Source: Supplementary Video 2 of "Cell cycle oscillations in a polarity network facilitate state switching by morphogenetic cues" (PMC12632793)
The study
The authors use early C. elegans embryos to ask how the PAR cell polarity network relates to the cell cycle. Two opposing groups of PAR proteins, anterior and posterior, occupy separate membrane domains. CHIN-1 is one of two effectors that act for the posterior group. CDK-1 is the main mitotic kinase.

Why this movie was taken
To test CDK-1's role directly. The embryo expresses endogenous mNeonGreen-tagged CHIN-1 (grey; brighter means more CHIN-1) and carries an analog-sensitive cdk-1 allele (cdk-1as), so that the ATP analogue 1NA-PP1 inhibits CDK-1 acutely. The drug is added, then washed out. One embryo is shown in a single panel, imaged at the cortex by HiLo illumination. Printed labels give the time in minutes and the treatment, from "0 ' +1NA-PP1" to "16 ' after wash out". It is not stated whether the clock restarts at washout. There are 30 frames; no scale bar is visible in the first and last frames.

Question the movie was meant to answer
Does CHIN-1 at the membrane change when CDK-1 is inhibited and when the drug is removed, and if so, how?

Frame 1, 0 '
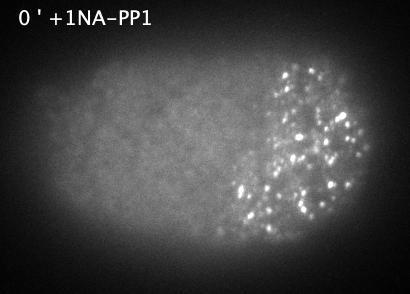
The embryo is already polarized: CHIN-1 is assembled into discrete membrane clusters confined to the posterior third or so of the cortex. The anterior carries only a diffuse haze, probably cytoplasmic CHIN-1 lying beneath the membrane. No furrow divides the embryo, so this is most likely the one-cell zygote.

From other work, the anterior group (PAR-3, PAR-6, PKC-3 and CDC-42) and the posterior group (PAR-2, PAR-1, LGL-1 and CHIN-1) exclude each other from the membrane. PKC-3 phosphorylates and displaces PAR-1, PAR-2 and LGL-1; keeping CHIN-1 out of the anterior also requires PKC-3, but whether PKC-3 acts on CHIN-1 directly was left open (PMC5563072). In return CHIN-1, a GAP for CDC-42, keeps active CDC-42, and so the anterior complex, from spreading backward. The sharp drop in clusters at the domain edge fits that antagonism. Clusters vary widely in brightness, and so probably in CHIN-1 content, with dimmer, smaller patches between them, suggesting CHIN-1 molecules gather locally rather than coating the membrane evenly.

The experiment asks whether CDK-1 activity controls this membrane pool. 1NA-PP1 fits the enlarged ATP pocket of CDK-1as, so adding and removing it should switch the kinase off and back on. The drug has only just been added, so this frame serves as the near-baseline state. Without a nuclear or spindle marker, the exact cell-cycle stage cannot be read.

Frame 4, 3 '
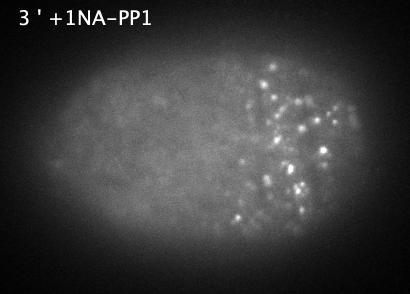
The posterior membrane still holds CHIN-1 in clusters three minutes into drug treatment, but it has probably begun to lose them. The domain edge stays near its earlier position and no clusters spread into the anterior, suggesting that PAR antagonism still confines CHIN-1.

Within the domain, fewer clusters are distinct than at the start, and many of the small, dim ones are missing, while several bright ones persist or have formed. Focus drifted after drug addition, and that blur is enough to account for the missing clusters at 1 and 2 minutes. By 3 minutes focus has mostly recovered, yet the summed cluster signal is roughly a third lower than the remaining blur would explain, so a modest net loss from the membrane is likely. Whether clusters are dissolving, shrinking or partly merging cannot be told, because the pattern rearranges too much between minutes to follow individual clusters; the cortex is probably moving or clusters are turning over.

Such an early start is plausible for this drug: with an analog-sensitive PKC-3, 1NA-PP1 changed PAR-2 localization in zygotes within about one minute (PMC9391946).

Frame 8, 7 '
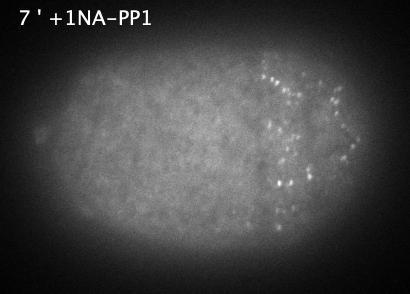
The posterior membrane is steadily losing clustered CHIN-1. At 4 minutes focus is as sharp as at the start, yet only about two thirds as many clusters are distinct and their summed signal is about half; by 7 minutes the remaining clusters are fewer, smaller and dimmer, and hold about a fifth of the starting signal. Clusters stay crisp as they shrink, so focus is an unlikely cause, and bleaching fits poorly because the diffuse haze has not dimmed.

The decline is gradual, with no long lag before it. That suggests CDK-1 activity helps CHIN-1 stay clustered, either directly or through other PAR proteins, with turnover outpacing assembly once the kinase is blocked. So far the loss is spread over the domain: clusters have thinned by half or more near the pole as well as toward its front, and a few edge clusters nearest the anterior are gone. This looks more like weakened assembly everywhere than like the domain being pushed back from its edge.

Released CHIN-1 could add to the slightly brighter haze, though a deeper focal plane or brighter illumination could do the same. The remaining clusters are still posterior, so polarity has not collapsed. No furrow has formed, consistent with cell-cycle arrest. Washout will test whether the loss reflects CDK-1 inhibition.

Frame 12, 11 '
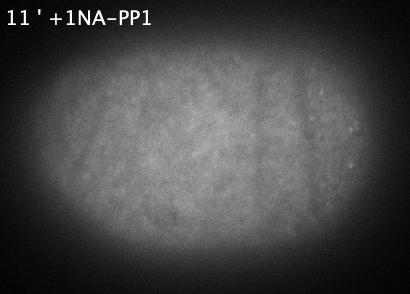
The posterior membrane has now lost nearly all its clustered CHIN-1, leaving only a few faint spots near the posterior pole. Clusters across the domain are still evident at 8 minutes, drop sharply by 9, and dwindle to a few by 11. In this final phase those nearest the anterior mostly go first, while the number near the pole hardly changes until after 8 minutes. The diffuse haze has not dimmed to match, and the signal between the former clusters does not rise relative to the anterior, so CHIN-1 has more likely dispersed into the cytoplasm than been bleached, degraded or spread as a thin membrane layer. Some focus change is possible, but the stepwise loss argues against it as the main cause.

If clusters need a threshold amount of CHIN-1, falling assembly could make the whole set dissolve quickly. Survival at the pole may mean recruitment is strongest there, or that anterior PAR proteins are encroaching from the edge; neither is labelled here. Losing CHIN-1 clusters therefore does not show that polarity itself has been lost. Clusters do not appear in the anterior, so this is loss, not relocation. No furrow ingresses, as expected if CDK-1 is blocked.

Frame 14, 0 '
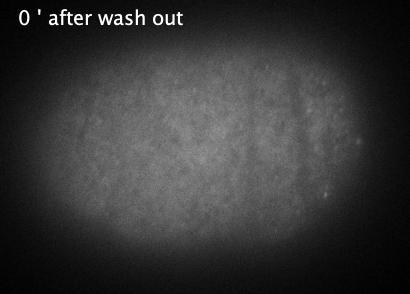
The posterior cortex remains almost empty of CHIN-1 clusters as the drug is removed, so the embryo enters washout near the low point of its response. A small group of clusters sits close to the posterior pole at 12 minutes of treatment; in the first washout frame only a couple of distinct spots and some faint ones remain, in different places. The decline has therefore largely levelled off, probably with a little CHIN-1 still assembling and dispersing, although cortical movement could also shift the spots. All the distinct ones are posterior, so a trace of the original asymmetry persists.

The clock restarts at washout, and the time lost in the exchange is not given. The haze is dimmer throughout the embryo, more likely a focus or illumination change than sudden CHIN-1 loss. No recovery is visible yet, as expected: 1NA-PP1 must leave the embryo and CDK-1 must regain activity before clusters could rebuild. This frame is the baseline for reversibility.

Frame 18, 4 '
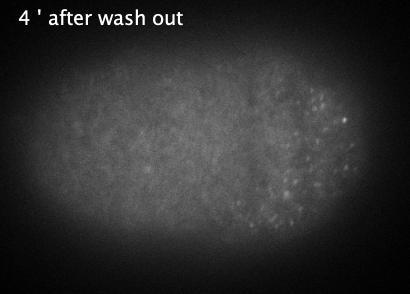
The posterior membrane is rebuilding CHIN-1 clusters, so the loss under 1NA-PP1 is at least partly reversible. A few bright spots near the pole at 1 to 2 minutes give way to more at 3, then to dozens of mostly small clusters by 4, reaching farther toward the anterior along one flank. This roughly reverses the order of loss, as expected if recruitment is strongest near the pole or the posterior domain is re-expanding.

The return fits CDK-1 regaining activity as the drug leaves, and argues against bleaching or degradation as the main cause of the earlier loss. CHIN-1 is probably reassembling from the existing cytoplasmic pool; the haze dims meanwhile, though bleaching or focus could contribute. Better focus might reveal some spots, but the progressive increase suggests real assembly. Apart from a few faint anterior spots, clusters return posteriorly, so the embryo kept a positional cue, perhaps other PAR proteins, while CHIN-1 was dispersed. No furrow is visible.

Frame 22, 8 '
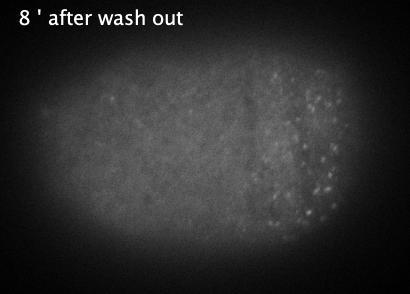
The posterior membrane keeps its rebuilt CHIN-1 clusters, but recovery has slowed: distinct clusters increase modestly by 5 minutes, then stay at a similar density through 8. They remain smaller and sparser than before treatment, so assembly and loss may be near balance at a lower level, perhaps because CDK-1 activity is only partly restored or cluster growth is slow.

The clusters are now spread more evenly across the posterior domain, no longer reaching far forward along one flank. This suggests that the domain edge is being re-established across the cortex, probably by PAR antagonism, although rotation or cortical flow could also redistribute them. Their arrangement changes each minute, so individual clusters cannot be followed. Except for a stray spot or two, the anterior stays clear.

No convincing furrow has formed; the dark bands across the posterior half have been present since the drug was added, do not deepen, and keep their place relative to the embryo while clusters move among them, so they are probably shadows from the eggshell or mount. Resumption of the cell cycle is therefore not established.

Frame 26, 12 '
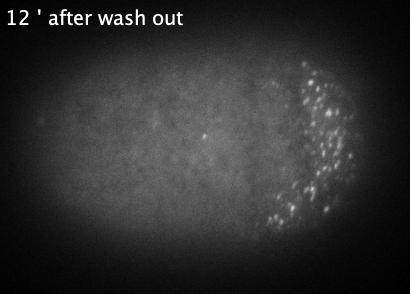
The posterior membrane has resumed building CHIN-1 clusters, so the plateau at 5 to 8 minutes was a pause rather than a final balance. Clusters near the pole become brighter by 9 to 10 minutes, look weaker at 11, probably partly from focus, and are clearly denser and brighter at 12. This further recovery fits rising CDK-1 activity, although CDK-1 is not measured here.

The CHIN-1 domain is also narrowing. Scattered clusters toward mid-embryo thin out over these minutes, leaving a compact cap with a sharper edge that still extends forward along one flank. Anterior PAR proteins may be removing CHIN-1 from the front of the domain, or posterior-directed cortical movement may be gathering clusters, which would also raise their density. Rotation or tilt of the embryo could explain the slanted edge, but less easily the brighter clusters. One isolated spot lies near mid-embryo; otherwise clusters remain posterior. No furrow is evident, so cell-cycle progress is still unproven.

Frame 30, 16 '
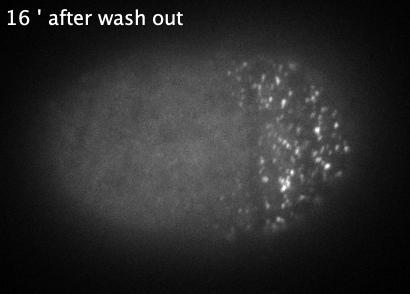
The posterior membrane has rebuilt a dense, broad CHIN-1 domain, so dispersal under 1NA-PP1 is largely reversible: clusters are about as numerous as before treatment, though somewhat dimmer. Clusters multiply and brighten in the polar cap through 13 and 14 minutes. The domain then advances toward mid-embryo, first along both flanks and then across the middle, until it again covers roughly the posterior third by 16 minutes. The narrowing noted at 12 minutes was therefore temporary.

The advance has two phases. Up to 14 minutes the front gains clusters while the cap also fills, so CHIN-1 is being added to the membrane and gaining ground against anterior PAR proteins. After 14 minutes the total number and summed signal level off near 90 clusters; the front keeps gaining while the polar cap thins. That looks more like clusters being carried forward, by anterior-directed cortical movement or a turn of the embryo, than like net assembly at the edge, although the dim, small clusters there could still be new. The anterior stays clear, and the stray mid-embryo spot is gone by 13 minutes.

Loss with the drug and return after washout support CDK-1 activity promoting CHIN-1 clustering, directly or through other PAR proteins. This single embryo cannot separate those routes, or exclude cell-cycle progression as the link. No clear furrow is visible.

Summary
The zygote keeps CHIN-1 in posterior membrane clusters. From other work, CHIN-1 is a CDC-42 GAP that helps keep the anterior PAR group out of the posterior, while PKC-3 activity keeps posterior proteins, CHIN-1 included, out of the anterior. As 1NA-PP1 is added (0 min), bright clusters fill roughly the posterior third. Loss probably begins by 3 min: summed cluster signal is about half the starting value at 4 min, a fifth at 7 min, and nearly gone by 11 to 12 min. It first thins clusters across the whole domain, then after 7 min clears the anterior side before the pole. Diffuse signal remains, so CHIN-1 has probably entered the cytoplasm.

At washout (clock restarted) the posterior cortex is almost bare. Small clusters return near the pole within minutes, number dozens by 4 min, plateau from 5 to 8 min, then brighten within a narrowed cap by 12 min. Clusters multiply until 14 min; then their number levels off while the domain shifts forward to cover about the posterior third again by 16 min. Clusters are almost entirely posterior throughout, and no clear furrow forms.

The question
Yes: clustered CHIN-1 leaves the posterior membrane under CDK-1 inhibition and returns after drug removal. Drug frames at 0, 4, 7 and 11 min show the loss; washout frames at 0, 4, 8 and 16 min show the recovery, to about the original number of clusters and roughly 60% of their summed signal, while the haze has also dimmed. Reversal in one embryo makes bleaching, degradation or permanent damage unlikely as the main cause, although focus and illumination vary.

The movie answers clearly whether and how clusters change, but only partly establishes CDK-1's role. CDK-1 activity is not measured, and this movie has no drug-treated embryo without the analog-sensitive allele. It cannot distinguish direct control of CHIN-1 from effects through other PAR proteins or cell-cycle state. The same study's PAR-1 movie shows similar behaviour: membrane PAR-1 falls within the first minutes of 1NA-PP1 and returns after washout, and the pronuclei fade from view only at about 14 min of washout, suggesting that the posterior membrane recovers before mitotic entry there.

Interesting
1. Loss has two phases: thinning everywhere, then retreat toward the pole, where clusters also first return. Assembly may weaken globally and fail last where recruitment is strongest, perhaps following PAR-2, or anterior proteins may encroach late. The order is fairly clear, its cause unknown. Imaging CHIN-1 with PAR-2 and PKC-3 during washout, with and without PKC-3 inhibition, would test this.

2. CHIN-1 returns to the posterior after near-complete dispersal, so a positional cue probably outlasts its clusters. PAR-2 is a good candidate: in the study's PAR-2/PAR-6 movie, PAR-2 stays posterior for 12 min of CDK-1 inhibition, though with the cytoskeleton also disrupted. I am less sure that it guides CHIN-1, since a few spots survived and could seed regrowth. Depleting PAR-2 before washout, or inhibiting for longer, would help separate these possibilities.

3. From 14 to 16 min of washout the front gains clusters as the polar cap thins, with no net increase. Cortical flow may be carrying clusters forward, but confidence is low: a turn of the embryo could look the same. Faster imaging of CHIN-1 with a cortical myosin marker would test it.

